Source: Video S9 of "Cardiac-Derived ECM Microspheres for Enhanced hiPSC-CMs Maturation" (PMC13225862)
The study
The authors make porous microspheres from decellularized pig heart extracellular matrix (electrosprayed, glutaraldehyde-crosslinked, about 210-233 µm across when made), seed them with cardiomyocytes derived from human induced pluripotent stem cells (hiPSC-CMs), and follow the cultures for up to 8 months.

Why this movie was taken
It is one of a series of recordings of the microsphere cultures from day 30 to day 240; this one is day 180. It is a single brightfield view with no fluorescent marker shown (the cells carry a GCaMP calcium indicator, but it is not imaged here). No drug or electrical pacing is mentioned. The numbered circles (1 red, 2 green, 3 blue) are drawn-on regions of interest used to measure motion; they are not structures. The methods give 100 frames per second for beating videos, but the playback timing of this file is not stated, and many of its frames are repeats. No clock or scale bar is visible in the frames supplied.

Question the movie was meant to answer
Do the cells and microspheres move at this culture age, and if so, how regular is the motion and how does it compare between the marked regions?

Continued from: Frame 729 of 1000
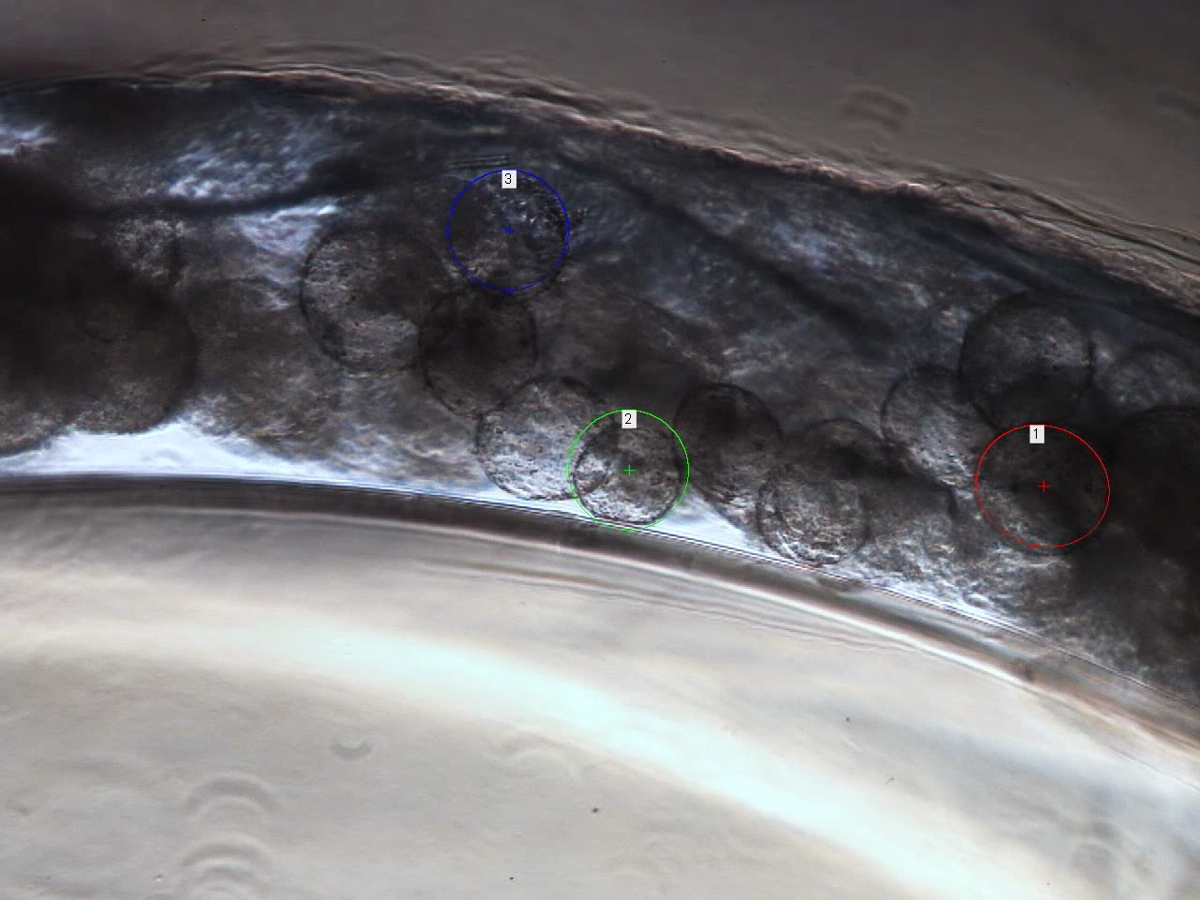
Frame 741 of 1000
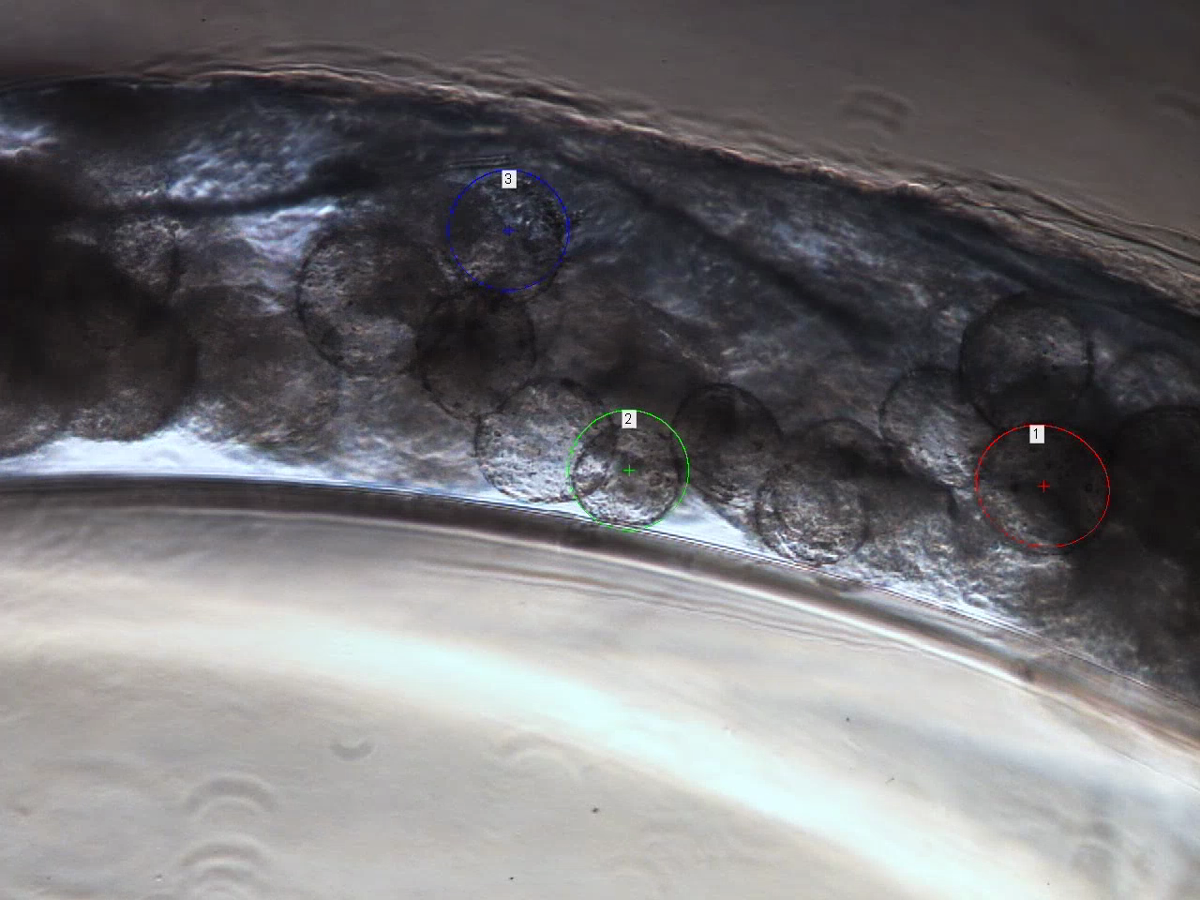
The cardiomyocytes now clearly shorten in the third beat. The large dark sphere is drawn further toward the vessel edge and its gap narrows, and this time the sphere beside region 3 and region 3 itself shift away from region 1, with a smaller shift in the sphere next to region 2. The movement comes early, and the image then repeats without visible recoil. Region 1 stays nearly still, as in the earlier pulls.

Calcium is probably still high, with cycling cross-bridges holding the connecting tissue and spheres under load. The repeated order, with the far end first and the sphere beside region 3 next, and the repeated gradient suggest the same activation route or the same mechanical constraints each time.

The small shift in my last note was the start of this beat. Timed from either the first shift or this stronger pull, the second interval is about 295 file frames, against about 275 for the first. That still favours slow, fairly regular firing, with a difference between intervals of under a tenth, but the picture changes only every 12 file frames or so, which limits the judgement. Recoil is still needed to complete the cycle.

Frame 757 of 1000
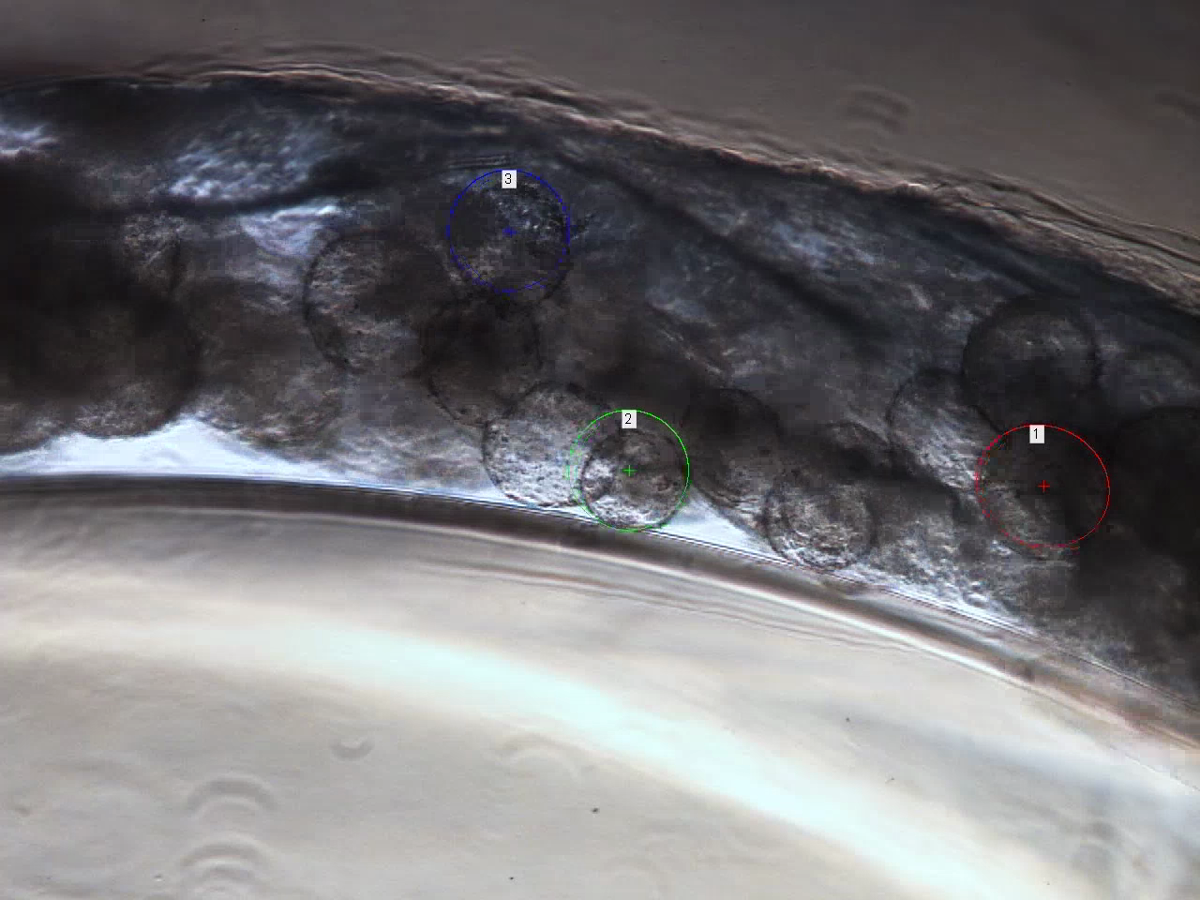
The far-end cardiomyocytes first deepen the third contraction a little, then release it as the band jumps toward region 1. Early in the interval the large dark sphere and its granular neighbour are drawn slightly farther toward the vessel edge and the sphere beside region 3 slightly farther from region 1, reaching the beat's greatest pull. Within the last few file frames the dark sphere lifts and reopens much of its gap, while the sphere beside region 3 jumps toward region 1 by about 6% of its width. The vessel edge stays fixed.

Cytosolic calcium at the far end has probably fallen far enough for cross-bridges to detach. But the granular sphere between regions 2 and 1, region 2 and the specks inside region 1 jump about as far as the sphere beside region 3, well past their resting positions, although they scarcely moved in the pull. As in both earlier beats, this points to later shortening of muscle at or beyond the region 1 end more than to elastic recoil.

The jump comes about 36 file frames after the beat's first sign, as before. Three similar cycles favour slow, fairly regular firing, though the return toward rest hasn't yet appeared.

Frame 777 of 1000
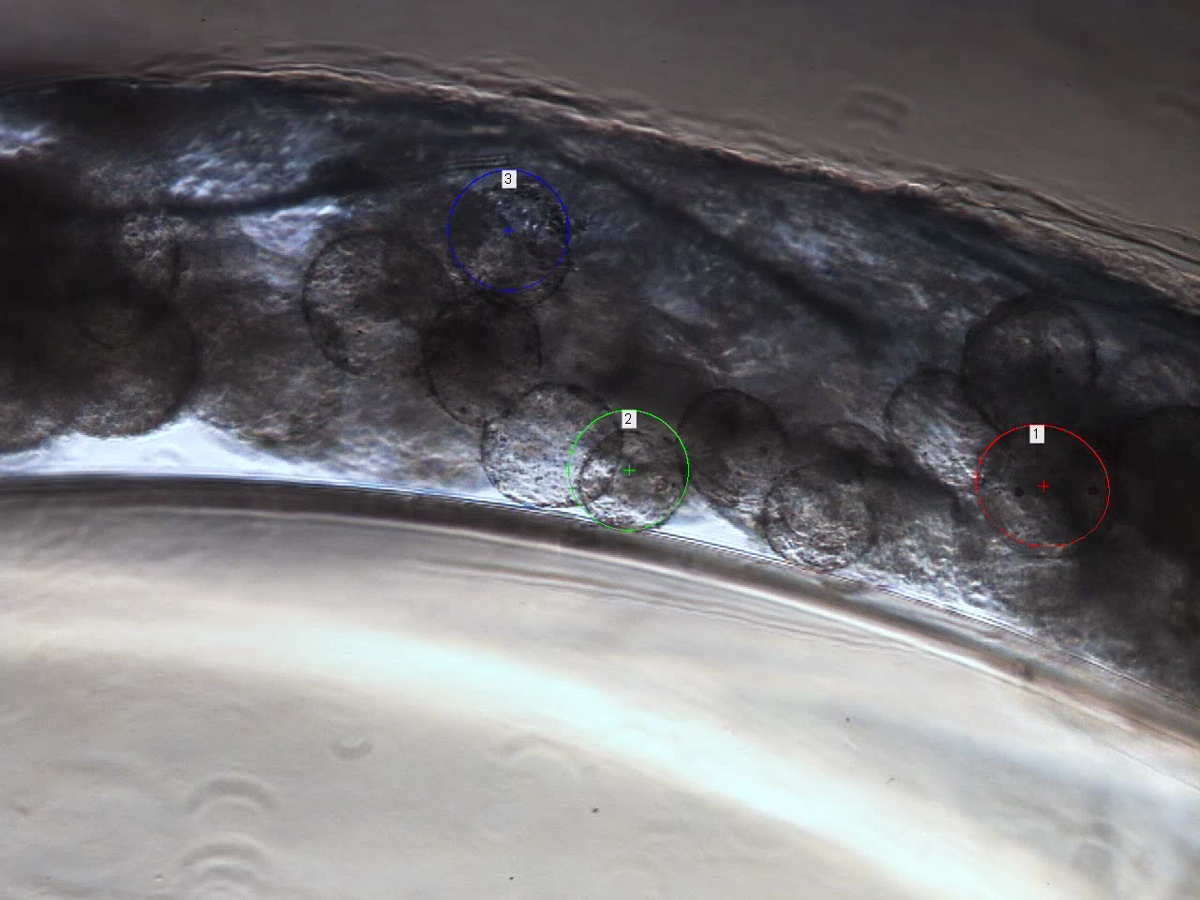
The cardiomyocytes most likely begin to relax from the third beat's excursion toward region 1. The sphere next to region 2, the granular sphere between regions 2 and 1 and the dark specks inside region 1 slip back away from the near end by about one to two percent of a sphere's width, in a single small step; the sphere beside region 3 moves even less. Most of the excursion is still held. The large dark sphere stays off the vessel edge, easing very slightly farther from it, so this isn't a new pull at the far end. The sharpening of the specks in region 1 is probably compression, not contraction.

The region 1 end thus keeps the band displaced for a while before letting go, which fits muscle there still carrying some force as its calcium falls. The slip is largest around region 1 and smallest toward region 3, as expected if the release starts near region 1, although so small a step is close to the limit of what can be compared. A viscoelastic return alone remains possible but doesn't readily explain why the excursion exceeded the pull.

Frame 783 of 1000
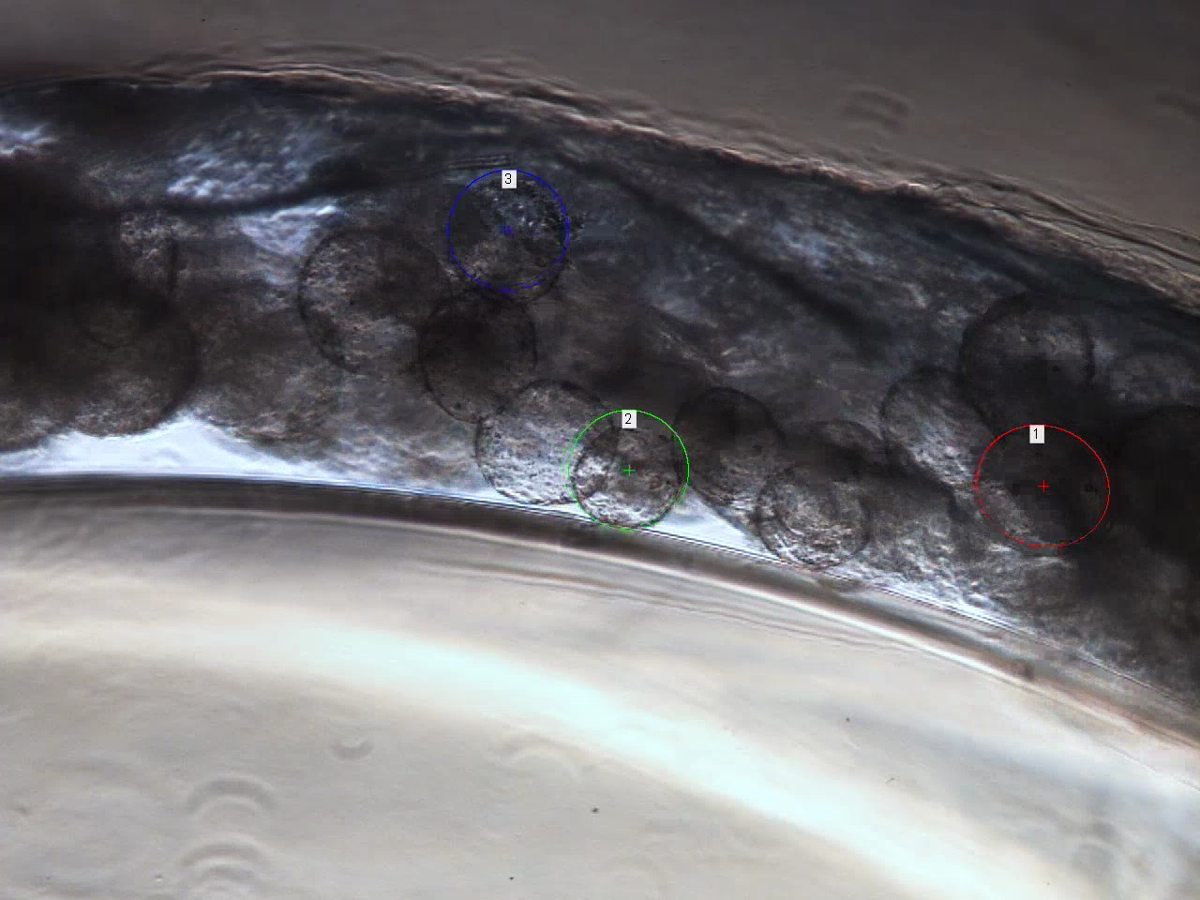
The tissue completes the return of the third beat along the band, probably as the muscle near region 1 lets go. The sphere beside region 3, the one next to region 2, the granular sphere between regions 2 and 1, the spheres bordering region 1 and the specks inside it all slide away from the near end together, by about 3-4% of a sphere's width, back to about their resting place along the band. The large dark sphere shifts slightly the same way and a little farther off the vessel edge, so the far end isn't pulling again.

The return comes roughly 26 file frames after the jump toward region 1. It is abrupt and shared by regions 1, 2 and 3, which fits muscle nearer region 1 shortening after the far end and then releasing as its calcium falls. The spheres in the middle and at the far end still lie about 2% of a sphere's width toward the vessel edge, so some strain remains in the matrix. Brightfield cannot show a delayed calcium signal, and the picture changes too rarely to time the release closely.

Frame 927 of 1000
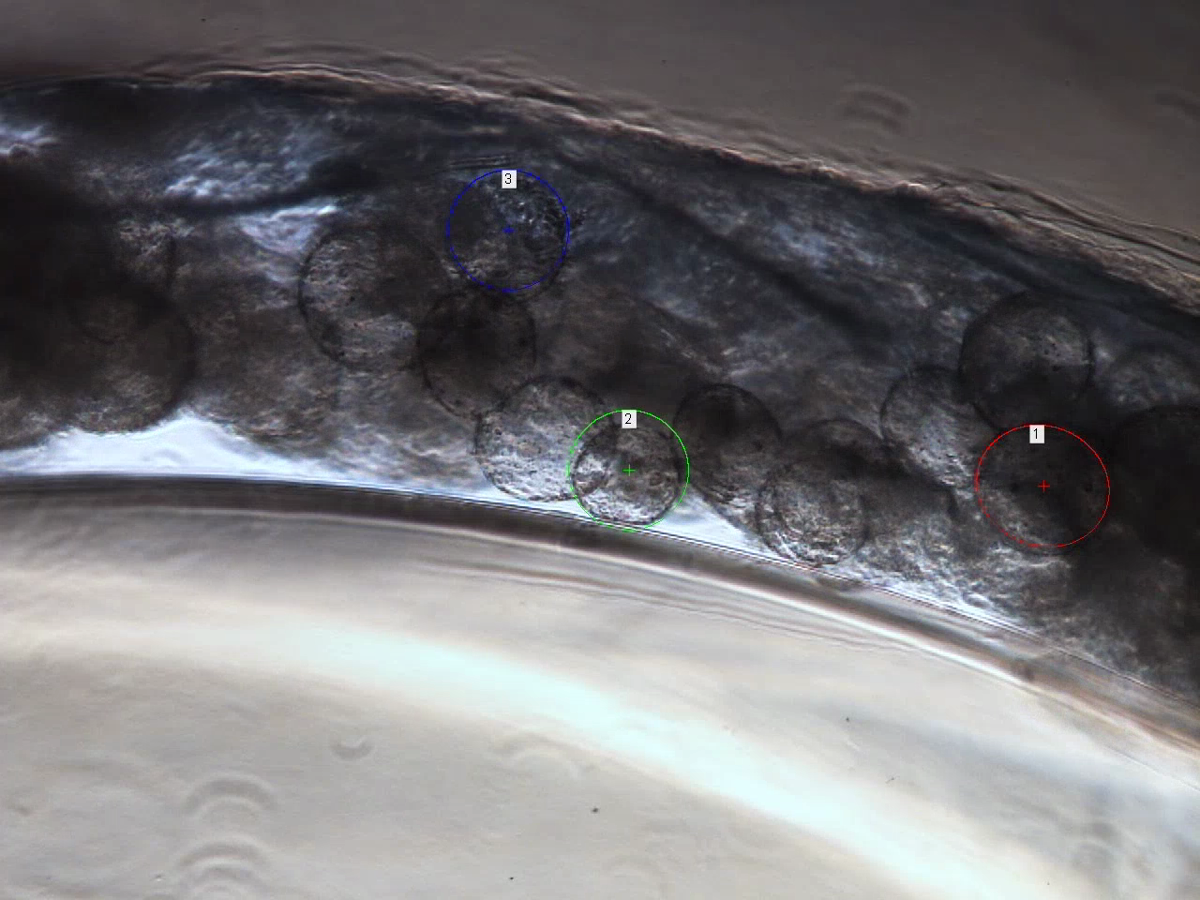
The tissue settles from the third beat and then rests, so the cardiomyocytes are most likely back in a long diastole. The settling is slow and runs through the band: the large dark sphere, the sphere beside region 3, region 3 and region 2 ease away from the vessel edge by about 2% of a sphere's width, losing half of what remains roughly every 30 file frames, and reach almost their resting positions late in the interval. Region 1's specks have little left to recover. No fourth pull appears, and the smooth decay leaves no room for an unseen beat of similar size.

The same fading return followed both earlier beats, which fits viscoelastic matrix and crosslinked spheres releasing strain. Calcium is probably low again, the sarcoplasmic reticulum refilled, and pacemaking cells depolarising slowly toward threshold. This quiet supports slow firing without extra beats, because intervals of about 275-295 file frames put the next onset near or just beyond the recording's end. Regularity therefore still rests on two intervals. The tissue's return to almost the same resting shape argues against lasting contracture.

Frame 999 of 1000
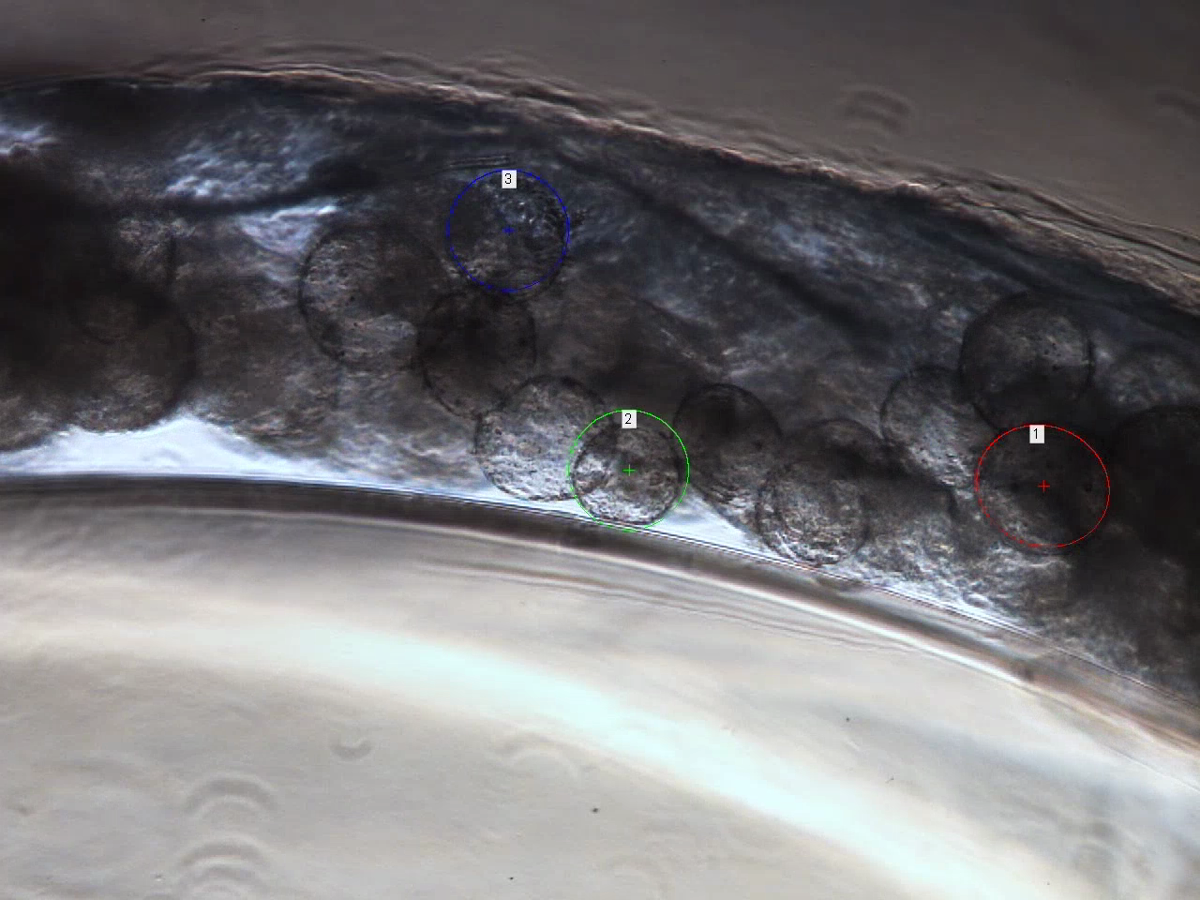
The tissue rests almost to the end of the recording, with the cardiomyocytes most likely still in the diastole after the third beat, and then gives a hint of the next one. In the very last image the large dark sphere lifts slightly farther from the vessel edge, by under one percent of its width, and its granular neighbour shifts with it, while the spheres around regions 1, 2 and 3 stay still. The same small lift at the far end came just before the first and second pulls, and a fainter one before the third.

So a fourth contraction is probably about to begin, as pacemaking cells reach threshold and the earliest muscle at or beyond the far end starts to shorten. The recording stops before any pull can confirm it. The lift comes nearly 280 file frames after the third onset, which fits intervals of about 275 and 295 and slow, fairly regular firing. The rate per minute stays uncertain, because the playback speed is unknown.

Muscle at day 180 therefore still appears to move its microspheres without reported pacing. The pull is strongest toward the far end and weakest at region 1, while the later excursion toward region 1 moves all three regions about equally. Whether the region 1 end is excited later, or only shortens later, would need the calcium signal.

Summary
At day 180, matrix microspheres sit within a continuous tissue that most likely contracts spontaneously. In hiPSC-CMs generally, pacemaker depolarisation admits calcium, which triggers more release from the sarcoplasmic reticulum. Cross-bridges then shorten the cells until calcium is cleared. The crosslinked spheres have no motor, so attached muscle probably pulls them and stretched matrix helps return them.

The tissue rested at first, then moved in three similar cycles. Pulls began at about frames 149, 425 and 721: the large dark sphere at the end far from region 1 was drawn toward the vessel edge by about 7% of its width, and the sphere beside region 3 then shifted away from region 1. About 36-38 file frames after each onset (frames 185, 463 and 757), the far sphere lifted and the whole band jumped toward region 1, well past rest. It slipped back along the band within another 12-38 file frames. A residual displacement toward the vessel edge then faded slowly, halving about every 25-30 file frames. By frame 997 the spheres had nearly regained their frame 1 positions, so no lasting contracture developed. A tiny lift of the far sphere preceded the pulls, and it appears again in frame 999, so a fourth beat was probably starting.

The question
The movie answers mostly. The tissue and its spheres clearly move: frames 149-223, 425-475 and 721-783 show the cycles, followed by slow settling and rest. Onset intervals of about 275 and 295 file frames favour slow, fairly regular beating, differing by under a tenth, but two intervals are few. The picture changes only about every 12 file frames and the playback speed is unknown, so beats per minute cannot be stated; 20 per minute would follow only if the file runs at 100 frames per second. During the pull, region 3 moves most of the marked regions (about 5% of a sphere's width), region 2 less (about 2%) and region 1 hardly at all. In the later excursion all three move about equally, by some 6-7%. This shows mechanical linkage, but not electrical synchrony or local force.

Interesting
First, each cycle has two opposed phases: a pull at the far end, then a larger excursion toward region 1. Regions 1 and 2 travel several times farther in the second phase than in the first, and the middle reverses before the far end lets go, so elastic overshoot is unlikely; later shortening at or beyond the region 1 end is the more likely cause. The pattern is certain, the cause moderately so. In spontaneously beating hiPSC-CM sheets, contraction can start at several sites even though excitation spreads one way (PMC7511828). Imaging GCaMP at both ends, then repeating with a myosin inhibitor such as blebbistatin, would separate calcium timing from motion.

Second, a tiny lift confined to the far end comes about 12-18 file frames before each pull. It is very clear before the first two, weaker before the third. The earliest muscle may lie deeper or outside the view, but that is a guess; wider, faster calcium imaging would test it.

Third, spheres move with little visible change in outline, so strain probably concentrates in the tissue between them. Confidence is low to moderate, because displacements are small and depth shifts are unresolved. Tracking beads embedded in spheres and interstitial tissue in three dimensions could measure how strain is shared.

